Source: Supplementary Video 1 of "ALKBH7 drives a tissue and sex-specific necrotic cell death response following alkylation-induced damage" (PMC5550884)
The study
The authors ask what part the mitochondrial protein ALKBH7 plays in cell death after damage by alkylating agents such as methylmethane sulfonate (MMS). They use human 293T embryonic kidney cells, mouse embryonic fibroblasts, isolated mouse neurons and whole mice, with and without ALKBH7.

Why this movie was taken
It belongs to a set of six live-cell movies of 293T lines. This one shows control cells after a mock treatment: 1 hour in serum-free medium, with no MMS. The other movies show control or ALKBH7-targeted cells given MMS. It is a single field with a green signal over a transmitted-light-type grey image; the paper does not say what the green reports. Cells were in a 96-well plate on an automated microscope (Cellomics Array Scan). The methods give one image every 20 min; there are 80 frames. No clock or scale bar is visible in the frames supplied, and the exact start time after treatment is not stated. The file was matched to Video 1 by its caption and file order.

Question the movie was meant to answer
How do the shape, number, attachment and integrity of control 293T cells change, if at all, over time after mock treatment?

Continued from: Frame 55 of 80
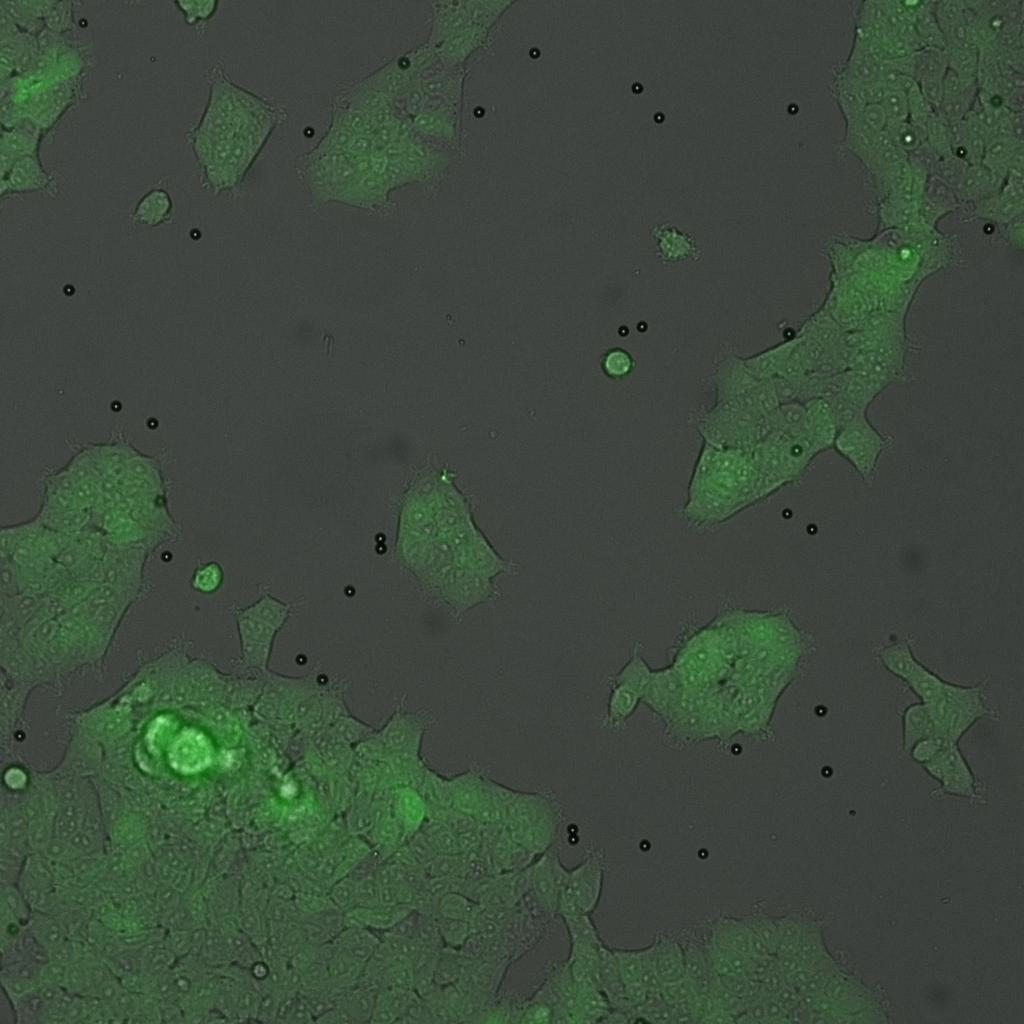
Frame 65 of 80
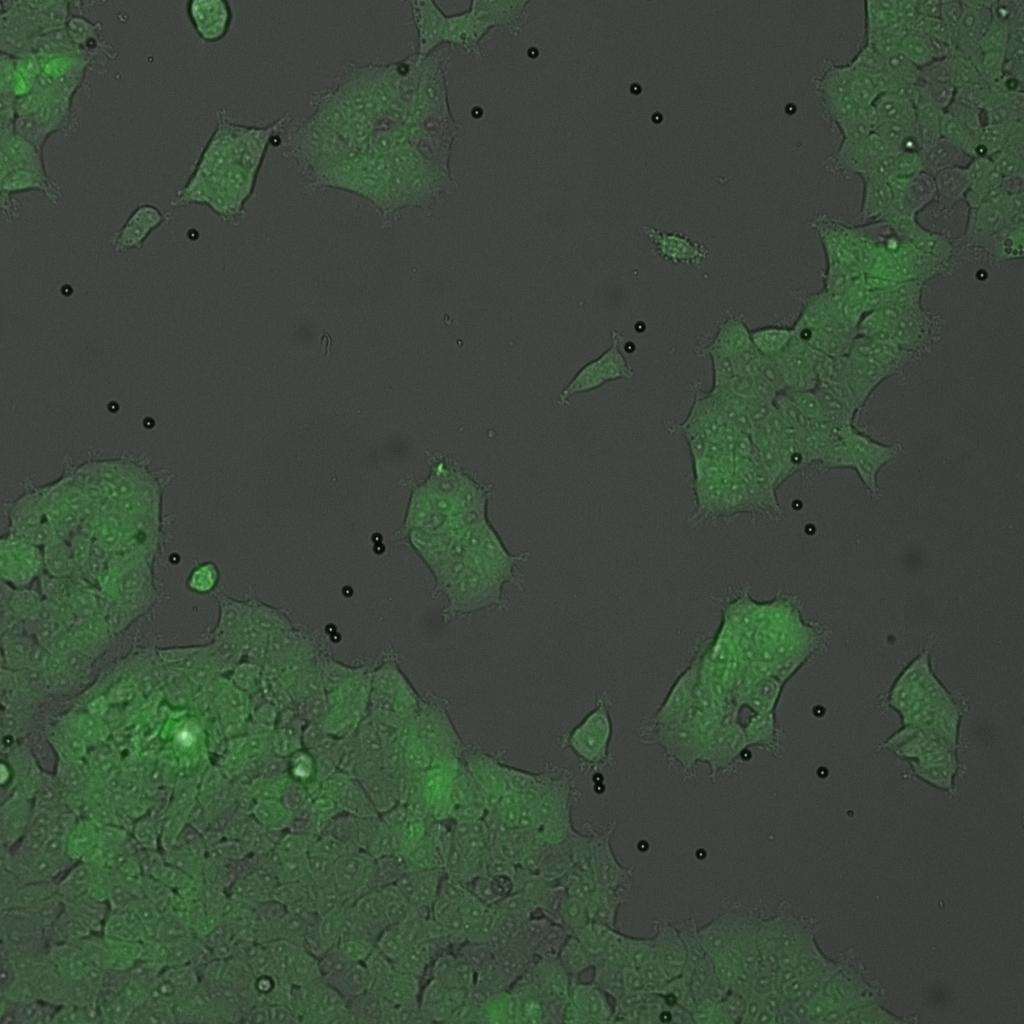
The control colony finishes turning a three-dimensional heap into a sheet over these 3 h 20 min. The larger mound keeps its rounded lobes for about an hour, then subsides within roughly 40 minutes, leaving only a small bright core. Stacked cells have probably gained contact with the plastic and spread, since the surrounding sheet stays continuous. A compact pale body remains where the smaller mound sat; it may be a loose or dying cell.

The cell that joined the colony's upper margin widens into an advancing lobe, and cells fill much of the gap between the colony and the bottom sheet. Probably migration and division both contribute.

The sphere beside the right strand stays round for at least 1 h 40 min, then spreads into a spindle without visible division, favouring reversible loosening over mitosis. The small cell from the right-hand angular island separates again, so its rejoining was only temporary. The round cell near the left sheet still does not spread. No population-wide rupture or signal loss appears.

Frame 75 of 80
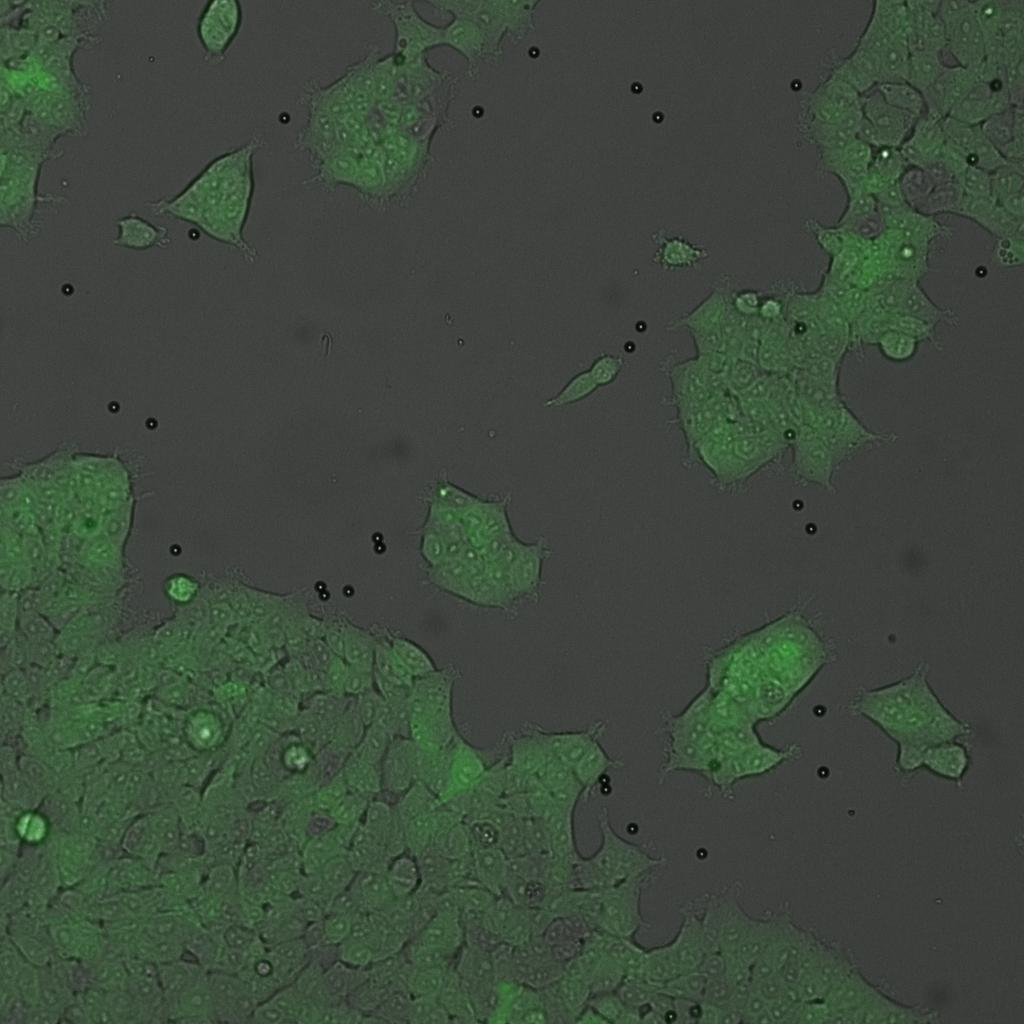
The control cells are closing the bare gaps and still dividing. The left sheet and the large colony seal the cleft between them within about 2 h 40 min, probably as protrusions meet and cadherin contacts form. The colony's margin also reaches the long-unspread round cell, which now sits at its edge without flattening. On its other side, the colony takes in the small cell that had left the right-hand angular island.

In the bay of the right strand, a plump cell rounds up, turns lobed and becomes two small spheres by about 2 h 40 min, probably daughters of a mitosis, still to re-spread. At the same strand's outer margin another cell has just rounded up. Within the left part of the colony, a bright cell also rounds up, and a line comes to lie across it; the line continues into the boundary between the flat cells around it and shifts as the sphere drifts, so it does not show a chromosome plate or furrow. Loosening or mitotic arrest are both possible.

The last mound continues to subside, leaving a round body on the sheet. A few granular, weakly fluorescent cells stand out in the crowded regions: injury or simply low reporter expression are both possible. Most cells remain attached and signal-positive.

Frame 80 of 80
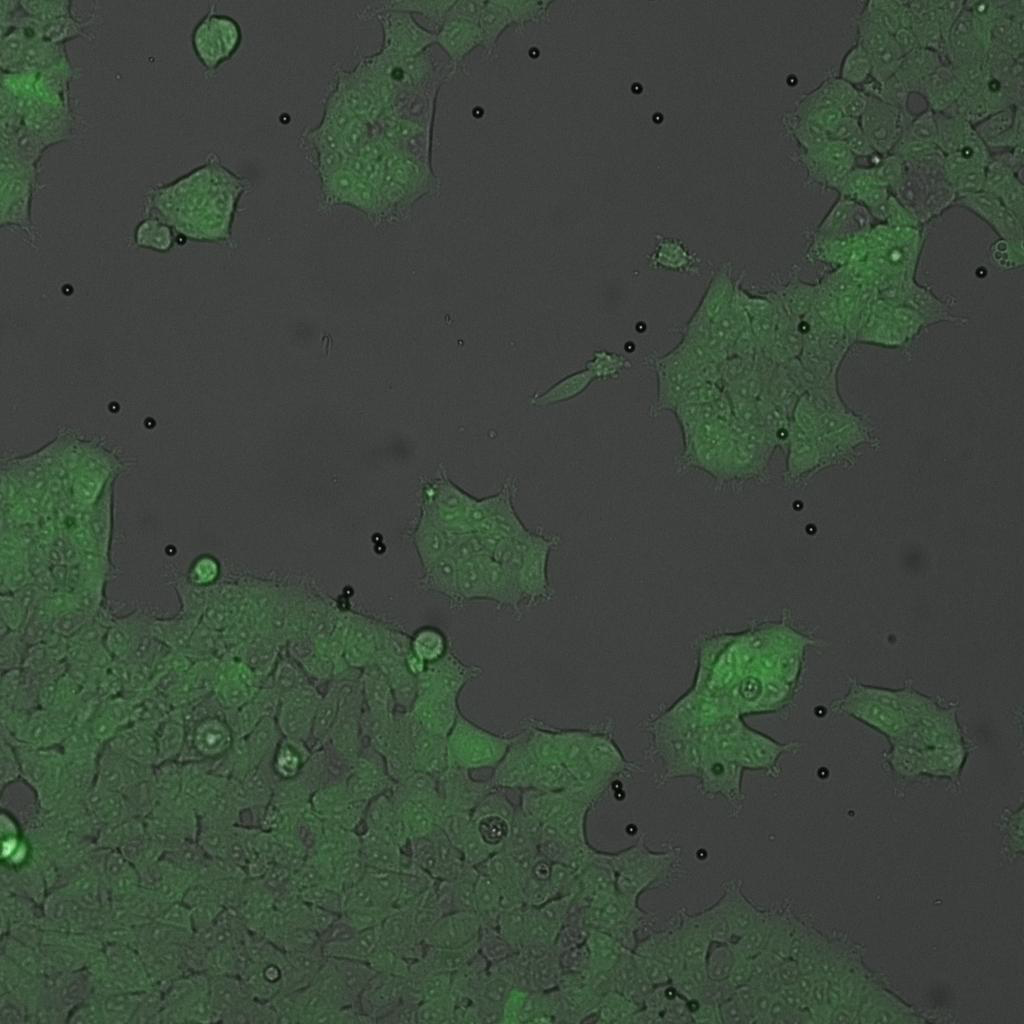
The control cells are still dividing and rebuilding adhesion after about 1 h 40 min more. The paired spheres in the right strand's bay flatten back into the sheet within roughly an hour, strengthening the mitosis reading. The round cell at that strand's outer margin becomes two lobes within about 40 minutes and is nearly flat 40 minutes later, the same sequence at full speed. Inside the colony, a cell that rounded against its neighbours blebs and then flattens within 40 minutes, probably another mitotic exit.

Other cells are loosening their grip. The bright sphere over the colony's left part drifts to the field's edge as a gap opens beside it; it finally looks two-lobed, but the boundary line still crosses it, so division remains unproven. One cell at the colony's upper margin becomes a sphere within an hour, and the upper spindle cell rounds in the final step; mitosis or partial detachment are both possible. The small triangular island contracts, touches its neighbour and partly re-spreads, probably through transient actomyosin tension.

Narrow gaps between colony cells become clearer, perhaps from tension, though focus may contribute. A few granular bodies could be dying cells, and the long-unspread cell stays round. Isolated losses remain possible, but most cells stay attached and signal-positive, with no population-wide rupture.

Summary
Human 293T cells balance integrin adhesion to the plastic, cadherin cohesion between neighbours and actomyosin tension. This movie shows the resulting shapes, not those molecules. Over about 26 h, the mock-treated cells recover, spread and proliferate. In the first 2 h 40 min, knobbly islands smooth and flatten, probably through actin protrusion and new adhesions. By 6 h most are angular or dome-like sheets, while the large aggregate has rounded into a spheroid. From about 8 h it spreads outward; by 11 h 20 min only a ridge stays thick, and by 21 h 20 min almost all of it has joined the sheet. Cells round up, split and re-flatten from the first 1 h 20 min to the end; at about 4 h 20 min to 5 h one even shows a single bar parting into two before it cleaves. So the cells cycle and rebuild adhesion after division throughout. Migration, spreading and division together fuse islands and close gaps. A few cells stay round, bleb or turn granular, but no wave of rupture or signal loss occurs.

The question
Control cells change from compact, ruffled groups to broad, mostly flat sheets (frames 1, 19, 35, 65 and 80). The share of the field covered stays near 28% for about the first 7 h, then climbs to about 44% by the end, so early change is mainly reshaping and later change is growth and spreading. Attachment strengthens overall, although single cells, and once a whole small island, round up temporarily, and one cell never re-spreads. Cell number evidently rises: divisions are seen around frames 3–9, 14–21, 26–35, 36–46, 46–53 and 72–79, and crowded areas expand, but entry from outside the field also may contribute and I made no count. Integrity appears preserved, since most cells keep their signal to frame 80; overall dimming early on affects thin and thick cells alike, so it is probably bleaching or illumination. The movie answers shape and attachment clearly, but number and integrity only partly: it is one field, the reporter is unidentified and there is no death dye. It cannot test ALKBH7 by itself; it provides the baseline. In the matching movie of MMS-treated control cells, by contrast, most sheets have drawn up into clusters of balls by about 13 h and remain so at 26 h.

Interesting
1. The aggregate first rounds up, then spreads like a wetting droplet. Adhesion to plastic may gradually overcome cohesion and cortical tension. I am confident of the sequence, not the cause. Blocking integrins, cadherins or myosin II while measuring spreading would separate these forces.

2. The upper-left island rounds up as a group within 20 minutes at about 7 h 40 min, shortly after one of its cells divides, yet re-spreads by 14 h 40 min. Its larger spheres match a mitotic cell in size, so these were whole rounded cells, not blebs. Dividing cells elsewhere bleb briefly too. Rounding or blebbing alone therefore does not prove death, which matters for scoring MMS movies; persistence does more. Recovery is clear; whether the group lost adhesion or entered mitosis together is my guess. A chromatin label with caspase and membrane-permeability dyes would tell.

3. Some lone cells stay compact for hours while groups spread, and one remains round from about 2 h 40 min to the end even after the colony reaches it. Weak adhesion, cell-cycle arrest or slow death could explain this. Other lone cells do flatten, one after about 20 h, so isolation is not sufficient. I am sure it persists, unsure why. Cell-cycle reporters, viability dyes and fibronectin coating could distinguish these.

